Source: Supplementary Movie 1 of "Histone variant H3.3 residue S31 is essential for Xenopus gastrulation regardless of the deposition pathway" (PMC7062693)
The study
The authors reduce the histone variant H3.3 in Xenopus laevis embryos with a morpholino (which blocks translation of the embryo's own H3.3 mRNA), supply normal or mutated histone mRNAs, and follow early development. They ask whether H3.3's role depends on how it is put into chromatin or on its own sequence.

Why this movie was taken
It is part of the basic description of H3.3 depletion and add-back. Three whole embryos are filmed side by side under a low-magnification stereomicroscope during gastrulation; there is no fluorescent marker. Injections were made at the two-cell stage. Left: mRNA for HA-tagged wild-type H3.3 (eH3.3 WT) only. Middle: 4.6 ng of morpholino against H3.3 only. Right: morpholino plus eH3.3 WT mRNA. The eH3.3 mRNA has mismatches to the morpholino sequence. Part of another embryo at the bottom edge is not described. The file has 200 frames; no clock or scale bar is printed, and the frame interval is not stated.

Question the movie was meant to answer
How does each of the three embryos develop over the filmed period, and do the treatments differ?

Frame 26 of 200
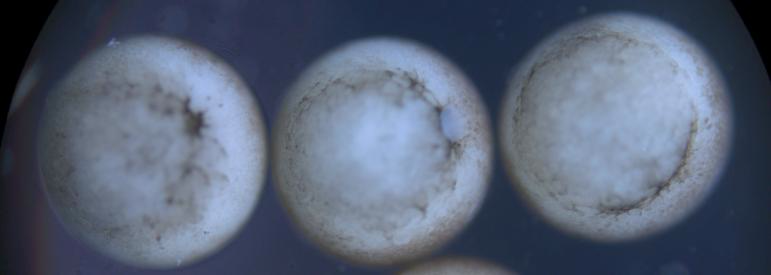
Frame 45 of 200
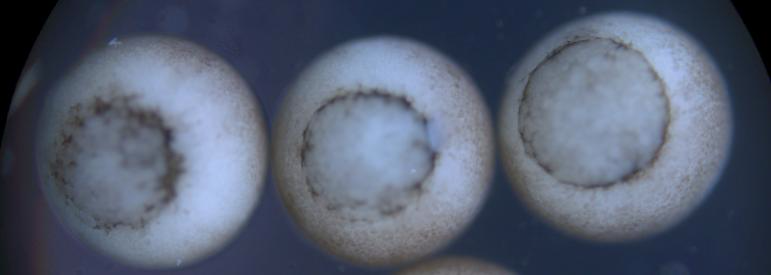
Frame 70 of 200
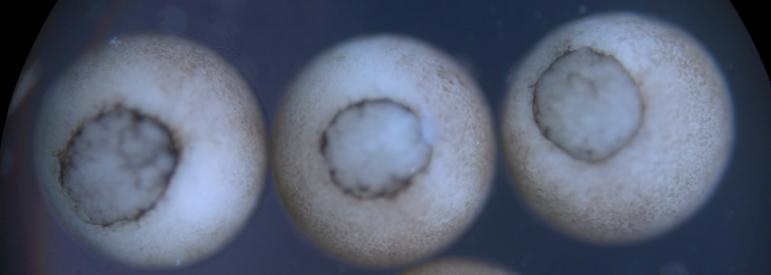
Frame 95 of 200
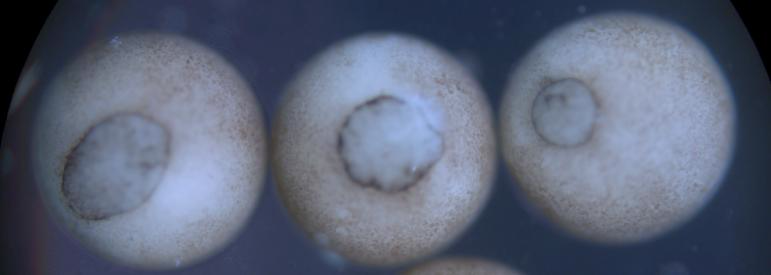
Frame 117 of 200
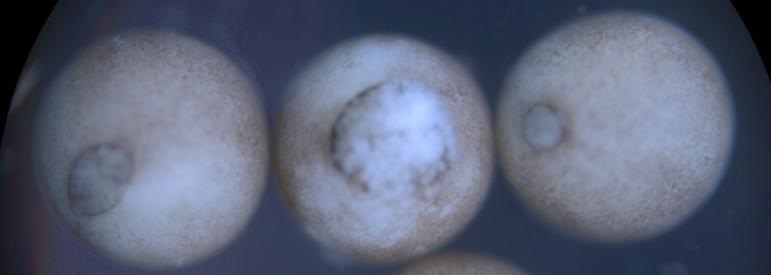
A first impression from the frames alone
The first-formed lip stops at about frame 52-57 and then backs up, while the opposite lip keeps advancing, so the depleted embryo goes wrong earlier than its plug diameter shows. Seen: the first-pigmented lip moves inward steadily until about frame 52, stays put to about frame 70, then moves back outward by roughly 5% of the embryo's diameter by frame 95 (by-eye estimate from the fixed close-up). The opposite lip keeps advancing, so the near-constant plug diameter after frame 80 is the sum of retreat on one side and advance on the other. In both embryos given H3.3 mRNA, the first-pigmented side travels much further than the opposite side. Established: the first-forming lip is normally dorsal, and dorsal convergent extension drives much of closure. Inference: the dorsal motor may fail first or be overpowered while ventral convergence continues. This could be the earliest treatment-like difference, before any visible break. Alternatives are a slow roll of the embryo or a local injury under the pale body. A tiny bright speck on the plug hardly moves over this period, which argues against rolling only if it is attached tissue rather than a reflection.

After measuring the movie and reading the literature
First blastopore lip stalls in H3.3-depleted embryo
In one frog embryo short of histone H3.3, the edge of the closing opening that formed first stops and slips slightly back while the far edge keeps coming, but a neighbouring embryo that closed normally also did this for a while, so the slip alone is not a sign of the treatment.

First, what speaks against the finding: in this movie an embryo that closes normally backs up more than the depleted one, and neither replicate at the same dose repeats it. Tests of dorsal identity or force cannot be run on these films.

During frog gastrulation a ring-shaped lip closes over the yolk, and the lip that forms first, usually dorsal, normally travels furthest. The first reader saw the depleted embryo break this rule.

The description is correct (1 of 1 depleted embryo). The first lip slows to a stop at frames 52-66, then moves outward by 4-13.5 px by frame 97, about 2-6% of the diameter. The opposite lip advances from 72.5 to 35.5 px over frames 45-95. It is not a roll: while the lip retreats, skin on both sides moves toward the opening, 11 px on the first side and 15 px on the far side.

The interpretation survives only in part. The embryo given H3.3 mRNA alone stops near frame 52, backs up 17-27 px on three of four lines to frame 83, then reverses and closes. Of the two mRNA-injected embryos, one retreats and one does not. A retreat is therefore not a treatment-specific early sign; failing to resume is what differs. Nor does the surface show a clear dorsal failure, since skin keeps arriving on the first side and the yolk surface slides toward that lip before frame 73. Yolk bulging against a stalled lip fits, but pressure and involution are untested.

The dose series keeps a narrower idea alive. In 2 of 2 embryos at 9.2 ng the first lip stops near frame 205 and later slips 4-8.5 px near its centre while the far lip advances. In 0 of 2 at 4.6 ng and 0 of 2 uninjected does this happen; those lips gain about 17-53 px after frame 200. Against a simple dose story, in the one clear 18.4 ng embryo the far lip stops too, and the other is ambiguous. The slips at 9.2 ng are small, vary with the line chosen, and a small rotation in one is not excluded.

The paper reports arrested, dose-dependent closure with stills and survival counts, not lip tracks. The nearest opened work shows closure stalling when dorsal convergent extension is disturbed, with convergent thickening able to close the ring alone. What could be new is only that H3.3 loss gives a sustained, one-sided stall above some dose. Testing it needs marked dorsal and ventral sides, several embryos per dose, and mRNA-only controls, because one such control shows how misleading a single transient can be.

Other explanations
1) Dorsal convergent-extension motor fails first. For: sustained stall with a still-advancing far lip in 2 of 2 embryos at 9.2 ng; monotonic first lips in 4 of 4 uninjected or 4.6 ng embryos; slightly less skin movement on the first side. Against: the closing mRNA-only embryo retreats more; 0 of 2 replicates at 4.6 ng; at 18.4 ng the far lip stops too; first-side skin keeps arriving. Needed tests (dorsal markers, lineage label, explants) cannot be run on these movies. About 25%.
2) Local injury or mechanical effect of the pale body. For: it lies on the retreating sector from frame 1, bright yolk first shows there around frames 95-103 (supplied frames), and the retreat is largest on the line nearest to it (13.5 px on y=155, 4 on y=165). Against: the retreat persists on y=165, and the first lips of the 9.2 ng embryos stall with no visible body on them. About 10% as main cause.
3) Rigid roll. Against: opposed skin tracks and a fixed outline. About 2%.
4) Fading or respreading of pigmented bottle cells moves the line, not the lip. For: the line pales after frame 70, and fades in the 18.4 ng embryos. Against: by eye the plug/skin boundary moves with it. About 3%.

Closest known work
PMC9064293 (passages opened), the nearest: dnWnt11 slows or completely stalls closure in normal embryos but only slightly delays ventralized ones; it cites Ewald 2004 for greater delay after dorsal than ventral Xdd1; ventralized embryos close symmetrically by convergent thickening. Same: dorsal-biased stalling with a remaining closing force. Left as new: H3.3 depletion, and tracking each lip rather than blastopore area.
PMC7062693 (passages and four figures opened; source): same movie, arrested and dose-dependent closure; no sidedness.
PMC5896886 (passages opened): ring tension from convergent thickening and extension; convergence in one region balanced by strain in another. Explants, no H3.3.
PMC12715262 (abstract only): Sox8 depletion gives closure defects.
Szenker et al. 2012 (not opened; not returned by search 28): H3.3-morphant gastrulation defects, known here only through the source and its peer review file.

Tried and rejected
Rigid roll: rejected for the depleted and mRNA-only embryos. Left-edge patches of the mRNA-only embryo move little and in mixed directions. Splice or brightness artefact: the 74->75 jump is global and later than the stall. The bright speck was not used; it may be a reflection. The 0 deg ray across the pale body was discarded. First tracks of far lips in uninjected embryos and of both 18.4 ng embryos partly latched onto embryo edges and were redone. 9.2 ng top: five lines within 8 px of y=125 agree (slip 7.5-8.5 px), but y=115, 135 and 145 creep on or mistrack, so the stall holds only near the centre of that lip. 9.2 ng bottom: at y=300 the slip is only about 1-1.5 px. The 9.2 ng slips are small beside the largest backward step in an uninjected embryo (4.5 px); the lost net advance is the stronger sign. 18.4 ng top: slip 6.5-13.5 px, but two of five lines end at or beyond their position at frame 200 or nearly so, so it is ambiguous. Roll was checked in movie 2 only roughly; in the 9.2 ng bottom embryo lower skin drifts 12 px and plug texture 9 px, so a small rotation there is not excluded.

